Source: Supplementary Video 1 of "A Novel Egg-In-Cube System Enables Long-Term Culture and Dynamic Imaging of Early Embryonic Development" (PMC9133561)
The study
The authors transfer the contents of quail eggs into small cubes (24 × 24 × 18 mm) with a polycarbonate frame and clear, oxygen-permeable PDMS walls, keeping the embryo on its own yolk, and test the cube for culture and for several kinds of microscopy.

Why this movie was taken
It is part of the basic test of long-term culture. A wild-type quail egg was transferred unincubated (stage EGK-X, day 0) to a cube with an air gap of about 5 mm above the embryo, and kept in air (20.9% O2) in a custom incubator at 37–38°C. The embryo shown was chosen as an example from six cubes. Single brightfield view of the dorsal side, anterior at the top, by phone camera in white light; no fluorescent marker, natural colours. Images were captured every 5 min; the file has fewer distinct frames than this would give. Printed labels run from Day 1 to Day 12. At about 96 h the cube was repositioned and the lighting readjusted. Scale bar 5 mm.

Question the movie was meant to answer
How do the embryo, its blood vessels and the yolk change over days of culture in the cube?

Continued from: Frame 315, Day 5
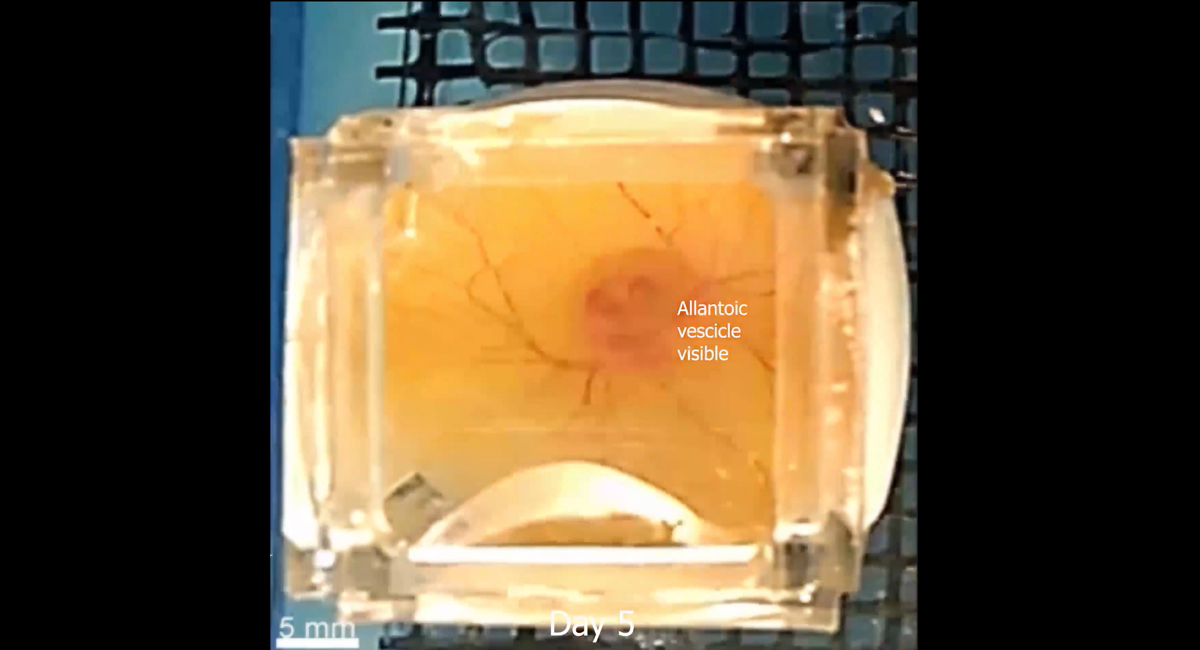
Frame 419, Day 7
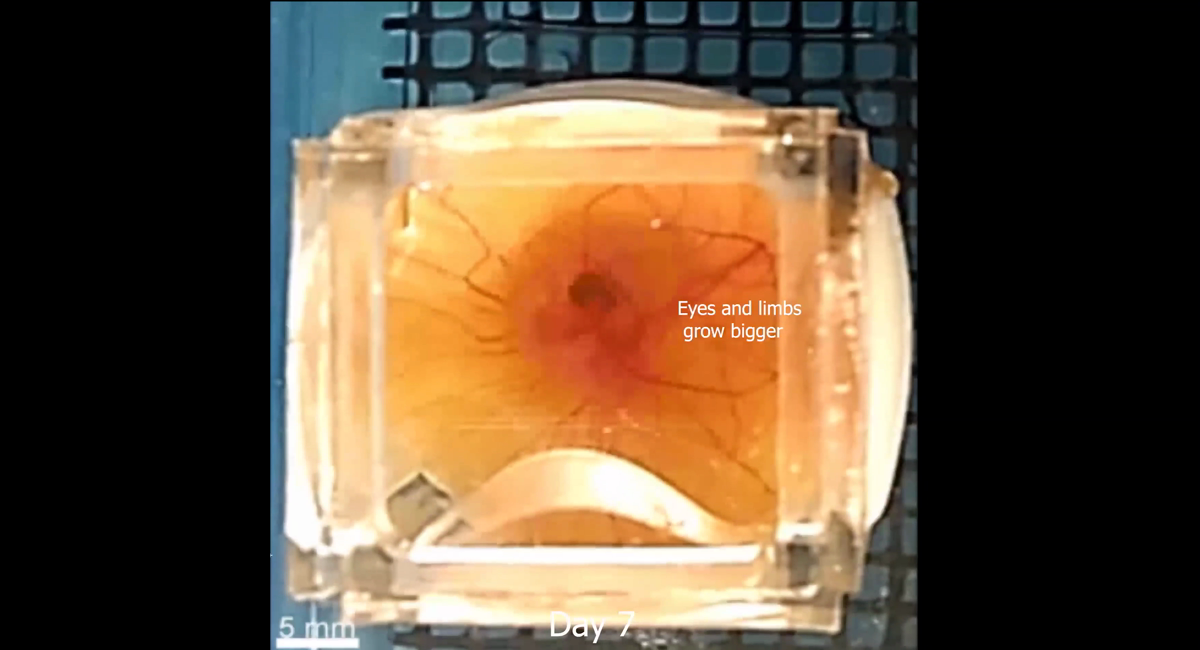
The embryo is building a second circulation. A vessel absent before emerges near its tail as Day 6 begins and lengthens toward the wall beside the multiply branched artery, from about 2 mm to about 6 mm in less than a day. On the same side, two limbs of another vessel darken and meet in a sharp bend at the wall, and late on Day 6 a thin loop rises over the anterior part of the translucent dome. All lie outside the old vitelline trunk paths, so they are probably allantoic vessels spreading with the dome, although one limb may begin on an old yolk-sac branch. In chick, the allantois starts to meet the chorion at about day 5 (PMC4821564) and their joint membrane becomes the respiratory surface.

The dome itself, smooth-edged, grows from a small anterior bulge, then spreads to the side of the long forked artery and hides that trunk's root by Day 7. It fits an allantois filling with waste fluid, though amnion may contribute. The haze clears at once, with fine and posterior vessels on their former paths, so nothing had regressed.

The anterior spot becomes rounded with a paler centre, then nearly black: a pigmented eye. It shifts by up to a millimetre or more between views throughout, so the body keeps rocking. The authors label limb growth, but I cannot separate individual limbs.

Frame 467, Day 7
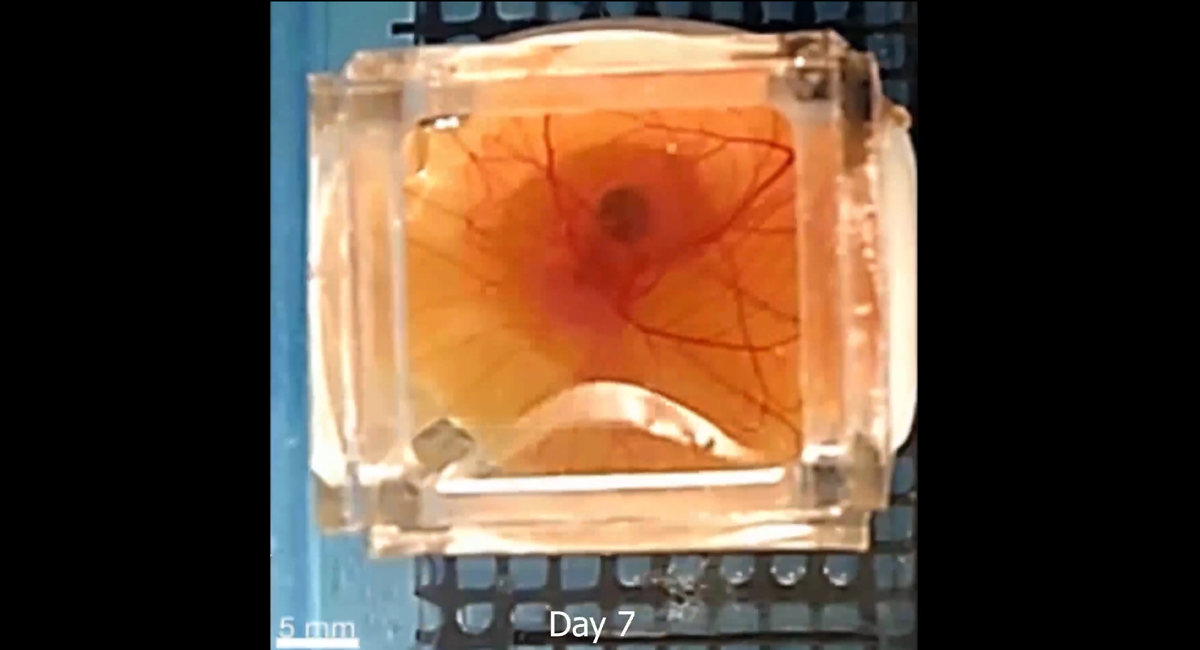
The embryo is rocking within its membranes while its eye grows and the new vessels thicken. The near-black patch becomes a larger, round, paler-centred disc, about a third wider by the end, as expected of a pigmented retina around the lens, so I would now treat it as an eye with confidence. It shifts back and forth by roughly a millimetre between views, while the outer vessels keep their layout. Other bird embryos are moved at this age by spontaneous muscle activity and amnion contractions; either could explain this.

The vessel opposite the forked artery, one limb of the bend that appeared at the wall, thickens into a trunk traceable to the embryo. The vessel near the tail and the anterior loop thicken with it, and finer vessels pass beneath them, so these three are probably allantoic and the deeper ones yolk-sac. Much of this precedes the cube's late shift, so lighting alone cannot explain it. The rapid widening fits rising flow through the allantois as it becomes a respiratory surface.

The translucent dome spreads anteriorly and over the forked artery's side, where branches fade, more consistent with covering by a filling allantois than with regression.

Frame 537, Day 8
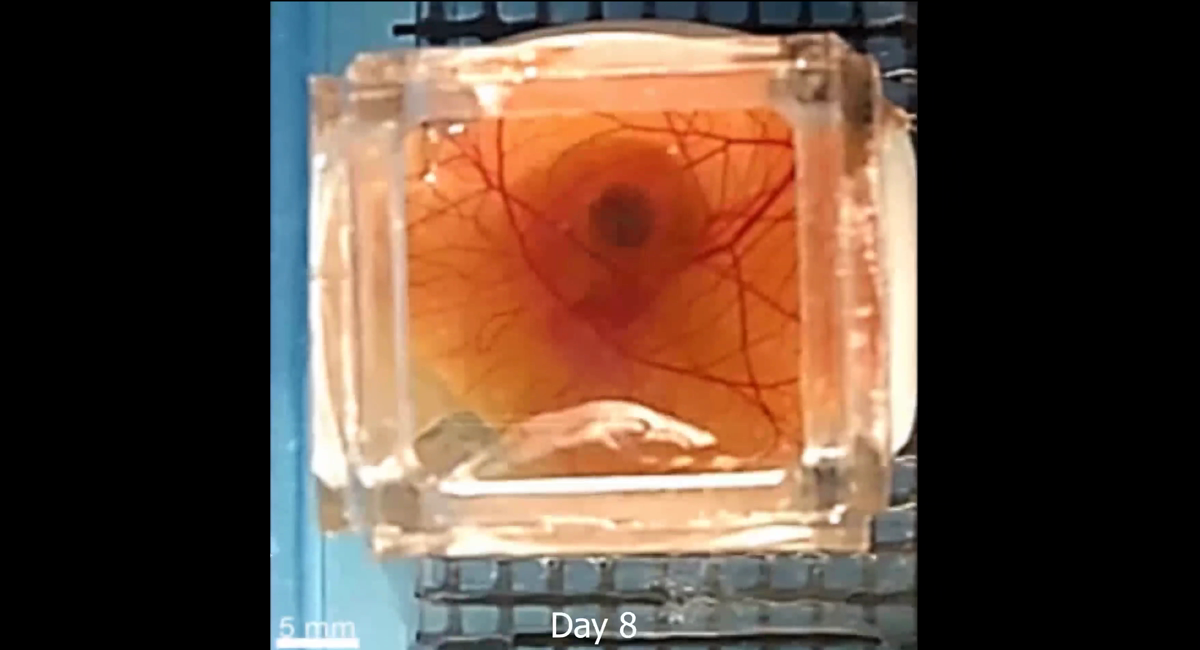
The allantois is probably spreading its own vessel bed beneath the chorion, adding a superficial respiratory circulation to the yolk-sac one. The anterior vessel thickens, shifts sideways away from the eye and becomes a long arc alongside the embryo, apparently over its tissue, which favours an allantoic vessel over an anterior vitelline vein. On the opposite side, the branch running from the tail region thickens markedly and crosses deeper trunks, consistent with two vascular layers. The dome's edge fades late while fine branches become visible over much of the area it had veiled; this fits a vascularising membrane, though the deeper late contrast also helps reveal them.

The eye's dark disc is only slightly wider, by about a tenth, so its growth has slowed or is partly hidden by tilting. Midway, the eye shifts and a second dark patch appears briefly across the head. This is probably the other eye exposed as the head turned. The head swings to and fro between views throughout, by about half a millimetre to a millimetre, so the embryo is still moving, either through its own muscles or through amnion contractions.

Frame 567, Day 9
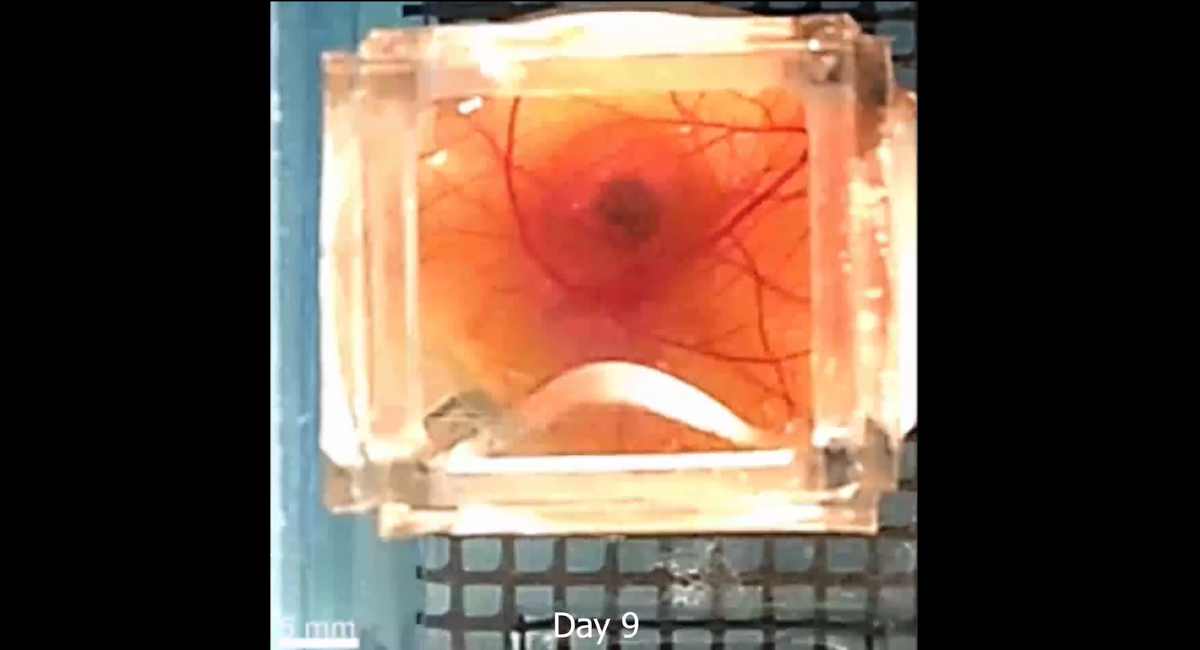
The embryo's respiratory circulation is now a single large tree lying over it. Late on Day 8 one view is lit through the cube instead of from above, and the arc-shaped vessel, the branch running posteriorly and the thick trunk opposite the forked artery are seen to join at one looped root near the embryo's belly, with a thinner vessel running beside the trunk. A common root by the body wall is what allantoic artery and vein would give, so these are probably chorioallantoic vessels. Another branched vessel passes beneath the posterior branch without joining it and is probably yolk-sac. The eye and trunk stand as dark shadows beside a brightly transmitting, probably fluid-filled space.

The embryo is moving its head strongly beneath this tree. Its eye first swings posteriorly and toward the arc, then returns anteriorly by nearly 2 mm as Day 9 begins, while the outer vessels keep their layout. In other bird embryos of this age, spontaneous neural bursts drive muscle twitches and smooth muscle contracts the amnion; the frames cannot separate them.

The arc bows outward around the embryo, more than the cube's own shift explains, as a vessel in a flexible membrane would. The eye shows no clear growth. Fine branches fade by the end as the light brightens, but the trunks remain filled.

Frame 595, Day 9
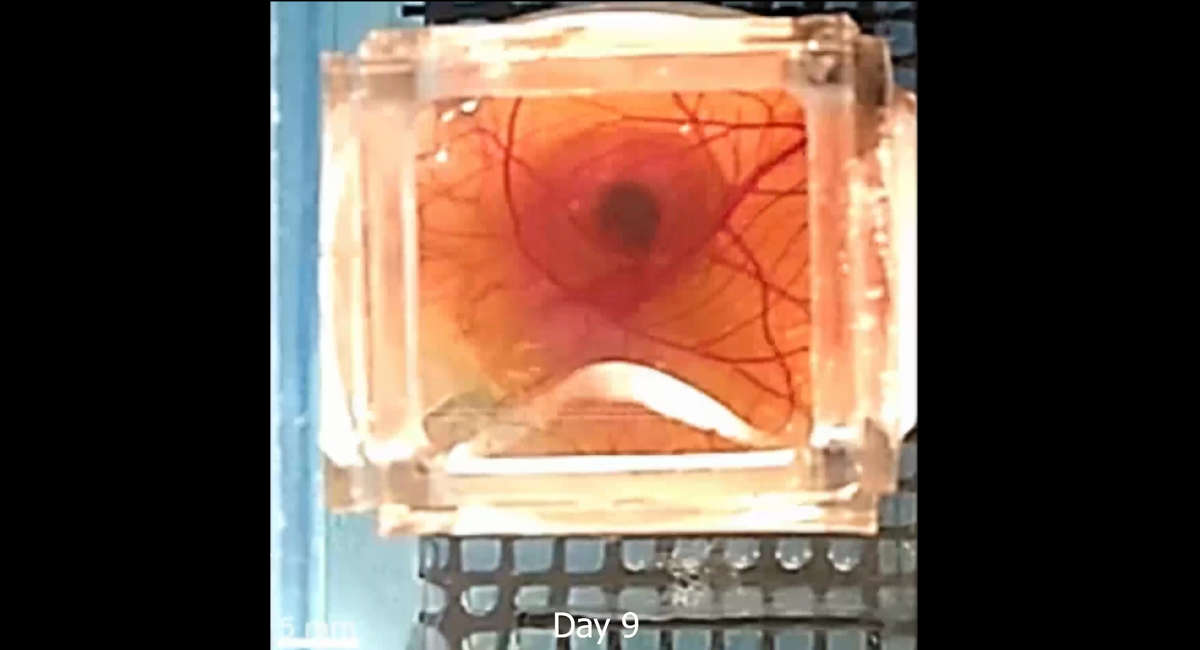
The embryo is still moving on Day 9, but for most of this interval it lies nearly still. Its eye swings about 1 mm early on, anteriorly and toward the arc, returns, and then holds its place, while the outer vessels barely shift during the swing. This fits intermittent motility in the embryo or rocking by the amnion; in other bird embryos of this age, activity alternates with rest.

Late in the interval, the thick, probably allantoic trunk opposite the forked artery shifts anteriorly by roughly 0.5 mm, bending where it meets the smooth outline around the head, though the cube stays put. The underlying yolk and membranes probably moved, or the embryo pressed against them.

The circulation remains filled: fine branches lost earlier reappear along existing paths, some as parallel twigs beside the posterior branch. The light dims as they emerge, so this supports brightness, not regression, as the cause of their loss; it does not prove new sprouting. The eye shows no clear growth, and neither heartbeat nor blood flow is resolved.

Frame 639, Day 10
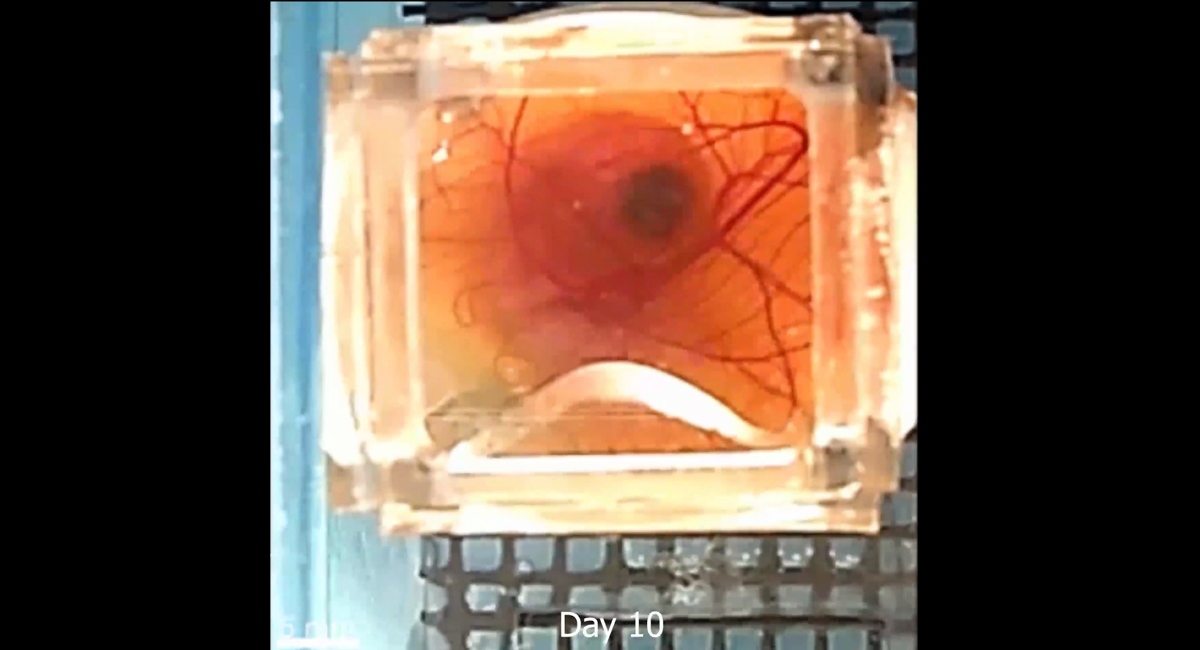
The embryo is moving vigorously again, and its movement now tugs on the vessels around it. The eye swings toward the thick trunk opposite the forked artery, back by more than 1 mm, then out again, settling about 1 mm from its start. When it swings back, the trunk's inner end and side branch bend, then straighten, and a bright glint briefly lies over the eye, so the head probably pressed the membranes upward. The driver could still be muscle or amnion.

Near the wall, the trunk and an anterior vessel meet again in the bend where they joined on Days 6 and 7. The junction had been hidden at the wall and slid back into view as the yolk or membranes shifted inward, so it is not a new connection. The trunk also resolves into parallel channels, probably an allantoic artery and vein running together.

A thin curled vessel appears beyond the posterior end of the arc and persists, either newly filled or newly exposed. The eye looks slightly wider, but its width varies with head position, so growth is uncertain. The main vessels remain filled, although the arc's posterior part fades against the embryo.

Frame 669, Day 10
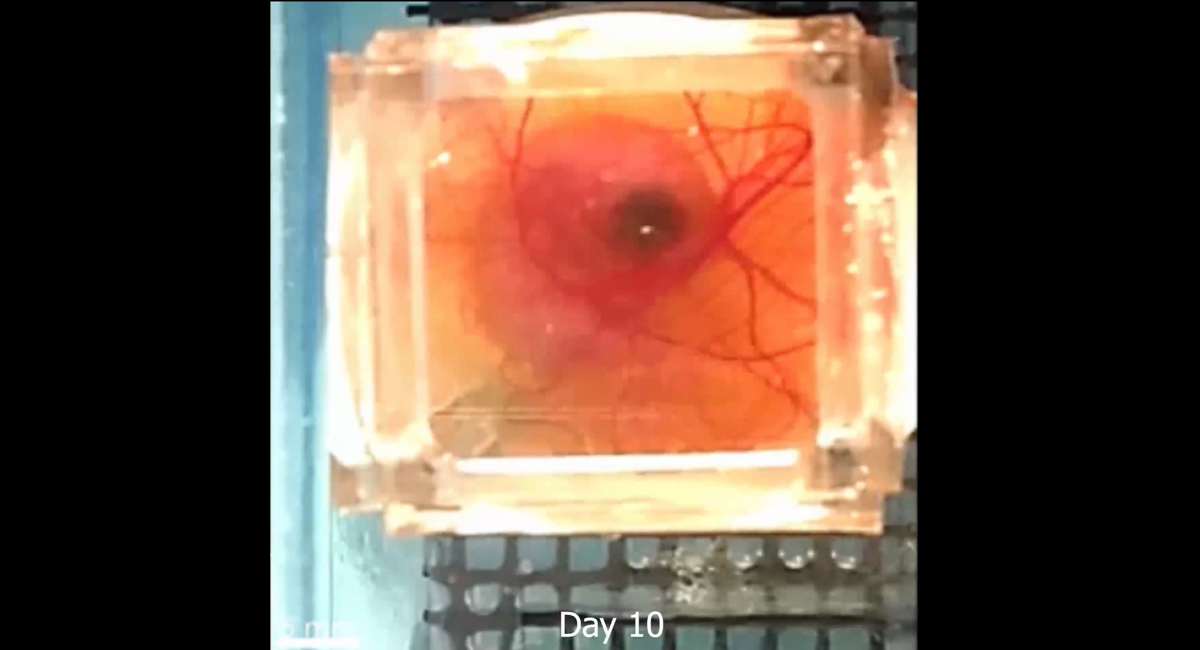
The embryo is alive and still moving, and its circulation comes through a passing veil intact. Pale haze, probably condensation in the humid cube, thickens over the embryo until only a blurred eye remains, then clears. The main trunks reappear filled and in nearly their old layout, so this was not loss of blood.

The eye makes small swings and ends about 1 mm from its start, mainly posteriorly, and the forking branches of the thick trunk bend slightly toward the embryo. This fits gentle pulling on flexible membranes, by embryo muscle or amnion. A glint over the eye is consistent with the head lying close under the moist surface.

A rounded pink mass now emerges posterior to the head; it is probably trunk, perhaps under allantois. The arc's posterior part is traceable again, so its earlier fading was probably contrast, not regression. Blood looks brighter red, but the illumination and reflections changed during clearing, so I would not infer better oxygenation. The curled vessel is no longer distinct, and the eye shows no clear growth.

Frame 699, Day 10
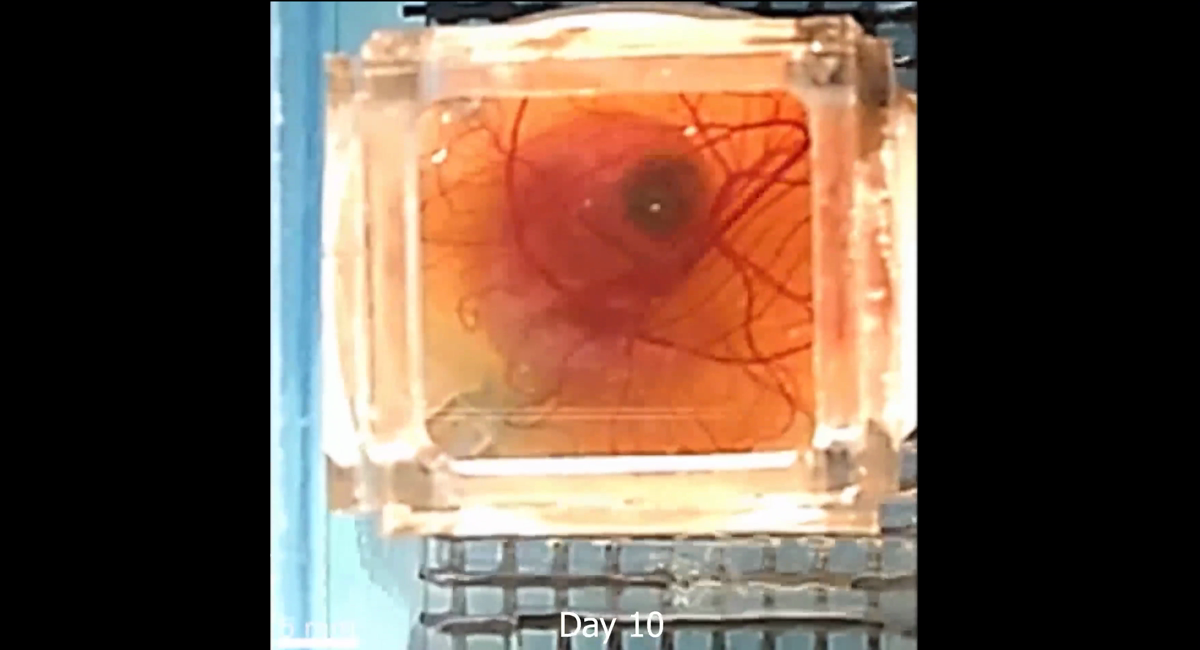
The embryo is still moving its head in repeated swings, while the membranes around it stay well supplied with blood. The eye moves anteriorly by about 1 mm, returns, holds roughly that position for much of the interval, then swings anteriorly again. Glints twice appear over the eye and the probable trunk together, and the dark disc briefly looks flattened, so the body probably shifts or rolls close beneath the moist membrane. Muscle and amnion contractions remain equally possible drivers.

Late in the interval the arc can be followed past the embryo straight into the posterior branch as one smooth curve lying over the body, which supports a single allantoic tree. The inner end of the thick trunk opens into diverging channels with a small loop between them, perhaps spread apart as the head tugs on their membrane. Fine branches also emerge outside the arc, and the curled vessel returns in its old place, so haze probably hid it earlier. Because contrast improves everywhere as the light dims, this is not proof of sprouting, and the darker blood does not show lower oxygen. Eye growth remains uncertain.

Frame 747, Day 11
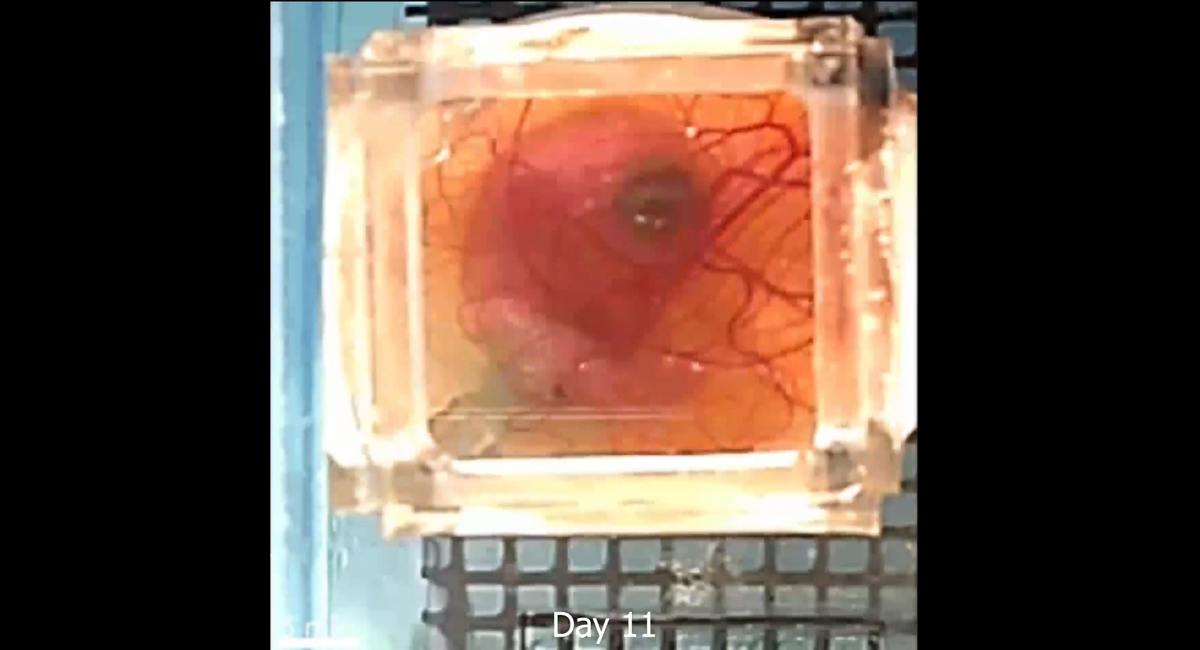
The embryo is moving strongly, and more of its body now lies near the surface, so growth, rolling or both are pressing it against its membranes. The pink mass behind the head, probably trunk under allantois, becomes broader and better defined. Reddish tissue now extends past the arc-shaped vessel, which fades against it.

As Day 11 begins, the eye shifts posteriorly by about 1 mm and its dark disc narrows to a band, then recovers. Later the same happens on a larger scale: the head first swings anteriorly toward the thick trunk, then posteriorly by more than 2 mm with the disc again flattened, and returns before the end. These reversing rolls show that the embryo or its amnion is still vigorously active. The disc stays less uniformly dark, with pale tissue around and partly across it; growing eyelids are possible at this age, but glare could mimic them.

The thick trunk's bend near the wall slides slightly inward and its branches become wavier, as expected if the membranes slacken or are drawn toward the embryo. The posterior branch thins and breaks up visually, probably veiled by the mass, though reduced filling cannot be excluded. A small dark spot appears intermittently within this mass; early feather pigment is only a guess.

